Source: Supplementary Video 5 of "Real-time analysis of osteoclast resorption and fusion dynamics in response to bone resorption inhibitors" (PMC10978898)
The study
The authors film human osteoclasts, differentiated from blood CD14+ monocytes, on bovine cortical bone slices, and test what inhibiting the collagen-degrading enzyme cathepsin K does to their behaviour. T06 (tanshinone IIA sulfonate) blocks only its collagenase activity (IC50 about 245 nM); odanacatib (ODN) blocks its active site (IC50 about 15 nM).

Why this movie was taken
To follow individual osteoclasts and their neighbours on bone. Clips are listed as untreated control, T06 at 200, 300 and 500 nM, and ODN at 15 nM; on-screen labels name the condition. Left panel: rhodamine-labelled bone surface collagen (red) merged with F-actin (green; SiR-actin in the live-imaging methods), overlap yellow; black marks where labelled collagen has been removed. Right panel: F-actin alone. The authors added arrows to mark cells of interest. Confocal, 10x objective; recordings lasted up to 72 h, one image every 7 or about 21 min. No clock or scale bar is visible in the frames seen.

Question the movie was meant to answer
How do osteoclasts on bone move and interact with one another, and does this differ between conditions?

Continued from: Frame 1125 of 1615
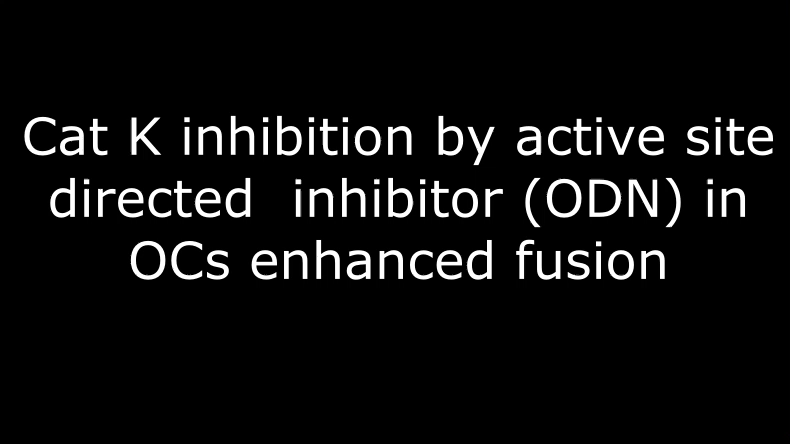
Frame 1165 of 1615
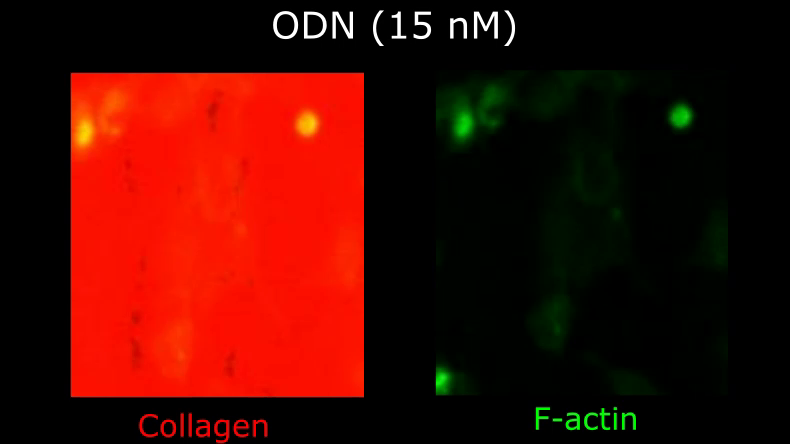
These are new osteoclasts, now in 15 nM odanacatib, and most appear to be at rest or only starting to organise for resorption. Near the centre, a very faint oval F-actin ring, consistent with an early or weak sealing zone, encloses collagen that is still labelled. A faint sheet seems to extend from it toward a small cell with a few actin puncta, so they may be one spread osteoclast or two neighbours. Weak F-actin could mean sparse podosomes, but early SiR-actin uptake or display scaling would look the same, so it cannot be credited to the drug.

A compact, actin-dense cell touches a curved, ring-like neighbour at the edge of the field, a possible fusion pair, while an isolated round body is probably a precursor or a dying cell. The small collagen-poor flecks fall in roughly parallel rows and match no actin ring, so they are more likely surface marks than resorption.

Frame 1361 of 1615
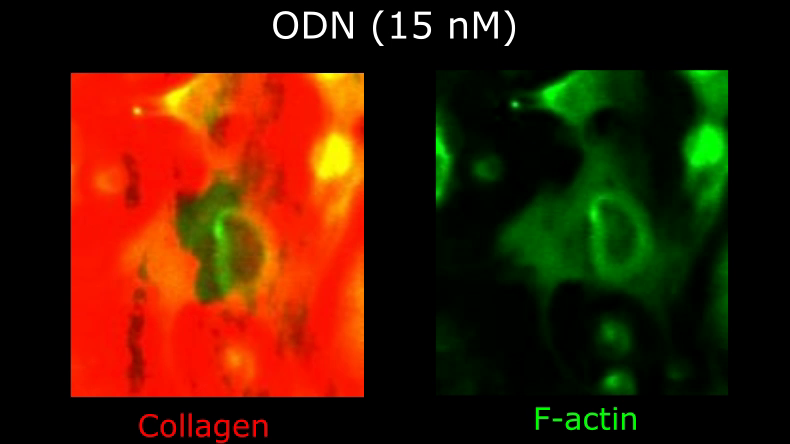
The central osteoclast resorbs in repeated bouts despite 15 nM odanacatib, and may have gained material from a neighbour between them. The faint ring was evidently already a working sealing zone, because a cleared spot appears within it. A second round ring then assembles farther down, around a separate new pit. The ring later re-forms between them and the intervening collagen disappears, joining the pits into one lobed excavation. The cell probably dismantles and rebuilds its podosome ring nearby, with enough cathepsin K left uninhibited to remove collagen.

During that third bout, a cluster of cells crowds against the osteoclast's flank and an actin-containing sheet becomes continuous with it, where the authors place an arrow. This is a plausible fusion, but no border or merger is resolved, and other compact cells there come and go as separate bodies.

The osteoclast spreads spiky lamellae, then narrows with dense actin on its upper side. That patch disperses as it spreads again and builds a larger oval ring, partly over newly thinning collagen, its strongest arc on the older, cleared side. A broad actin-containing neck now runs toward an actin-dense neighbour above, another candidate fusion site, but merger is not shown.

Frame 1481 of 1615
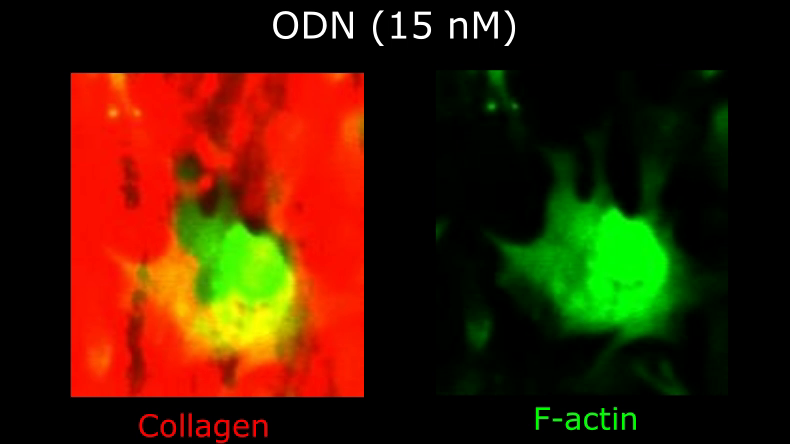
The central osteoclast has probably fused with a neighbour in 15 nM odanacatib, though not through the earlier neck, which pulls apart first. An osteoclast, perhaps the same neighbour, then spreads down to the old excavation and forms its own small ring. It soon contracts into a dense actin wedge against the central cell, and its ring gives way to one continuous sheet. The small cleared spot left behind suggests it was resorbing shortly before merging. Membrane merger is not resolved, so engulfment or overlap remains possible.

The central cell's ring begins thickening before this contact, gaining a nested inner arc and then becoming a dense actin mass, so this fusion cannot have started that remodelling, although the earlier contact at its flank might have. Signal saturation may hide a ring inside it. Labelled collagen is now largely lost beneath its upper part, so resorption continued. The dense actin finally spreads downward over labelled bone while the opposite edge retracts into fibres, suggesting that the enlarged cell is starting to relocate.

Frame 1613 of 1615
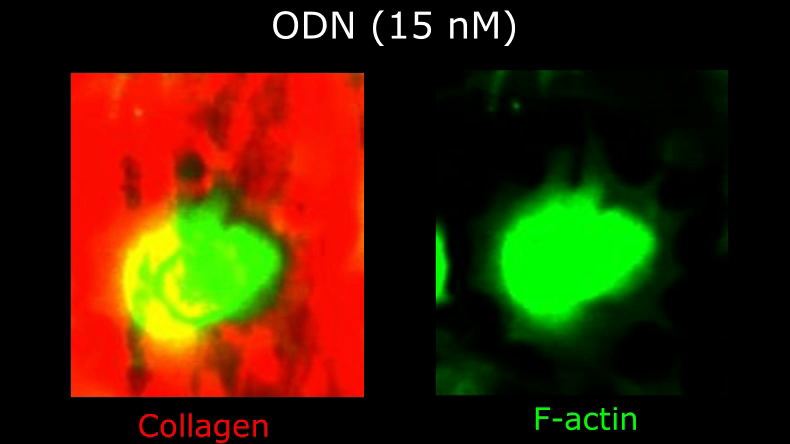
The osteoclast, probably enlarged by fusion, extends its resorptive front sideways rather than relocating, so the downward spread I took as departure was temporary. Its lamella first spreads in points around the dense actin mass. A curved actin band then forms on the side facing labelled collagen, separated from the mass by a thin gap. It broadens into a thick crescent, and the lamella and pointed extensions largely withdraw. Podosomes are probably being rebuilt into a new sealing zone there, though saturation in the F-actin panel hides their arrangement.

Collagen loss widens beneath the cell, with a curved line of loss reaching into the edge of the crescent, while most collagen under the crescent persists. This suggests lateral enlargement of the excavation, consistent with partial inhibition at 15 nM odanacatib.

No partner re-emerges, which strengthens the fusion reading, and passing neighbours do not visibly merge. The clip shows fusion and resorption coexisting under the drug, not a higher fusion rate.

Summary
Human osteoclasts seal themselves to bone with podosome-based actin rings, then remove the collagen beneath. These cells repeatedly built, moved and dismantled such structures, and sometimes probably merged.

No clock is visible, so times are movie frames.
- Control (to 501): The large osteoclast assembled a ring by 153 and led with a crescent by 273. It probably fused with a small ringed neighbour by about 316, replacing both cells' actin structures with a new ring, then turned and left a trench.
- 200 nM T06 (about 549–813): Two cells probably fused by about 580, and the merged cell resorbed while moving. It gained another partner at its rear by about 757, then pressed against a ringed cell without proven fusion.
- 300 nM T06 (817–1125): One osteoclast made a pit, probably fused by about 922, relocated, and led with a crescent by 1121. Its attached lobe stayed unresolved.
- 15 nM odanacatib (about 1165–1613): One osteoclast joined successive pits, with a possible fusion at its flank (about 1264–1315), probably fused by about 1450, then enlarged its excavation sideways.

Collagen loss continued in every clip. This fits partial inhibition: 245 nM T06 and 15 nM odanacatib are close to the doses that halve osteoclast resorption, not collagen cleavage itself (PMC12266958).

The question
The movie answers this partly. It clearly shows how osteoclasts move and interact: they alternate stationary rings with crescent-led movement, retract fibrous tails, and touch neighbours with varied outcomes. Examples are 153–497 (control), 645–813 and 1013–1121 (T06), and 1361–1613 (odanacatib).

Probable fusion appears in all four conditions, usually as two bodies becoming one without a partner re-emerging. Membrane merger is never resolved, and two contacts the authors arrow (877–913 and 1264–1315) are not convincing fusions in these frames.

The movie does not establish a difference between conditions. Each clip follows a few selected cells, and control cells fuse too. The authors say fusion rises with partial inhibition and normalises when inhibition is complete; that needs population counts. No 500 nM T06 clip is present in this file, despite being listed.

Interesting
1. Contact long preceded merging. At 200 nM T06, the upper osteoclast touched its neighbour broadly by 701, but joined at its rear by 749–757. Fusion-competent membrane may be local. In other work most osteoclast fusions occur across broad contacts or phagocytic cup-like structures, the latter linked to syncytin-1 (PMC6221100). Confidence is moderate to low. Two cytoplasmic dyes plus surface labels for phosphatidylserine or syncytin-1 could test this.

2. Merging goes with a rebuilt resorptive site. In control, the small cell's ring went first, a new ring formed at the junction (298–304), and only then did the large cell's crescent collapse (307–316). In odanacatib the partner's ring was also lost (1417–1450), but the central cell's actin had changed beforehand. The 300 nM cell's lobe kept its own ring for a time. The order is clear in control, but its link to fusion is uncertain. Faster imaging with a content-mixing dye would test it.

3. One osteoclast switched from pit-like to crescent-led behaviour at 300 nM T06 (1013–1121). Untreated osteoclasts commonly start trenches in pit mode (PMC5482982), so this dose did not abolish the switch in this cell. Fusion could have helped, because it came between, but cleared area in the odanacatib clip grew no faster after its clearest fusion. The switch is fairly secure, but its cause is unknown. Tracking fused and unfused cells across doses would separate these influences.

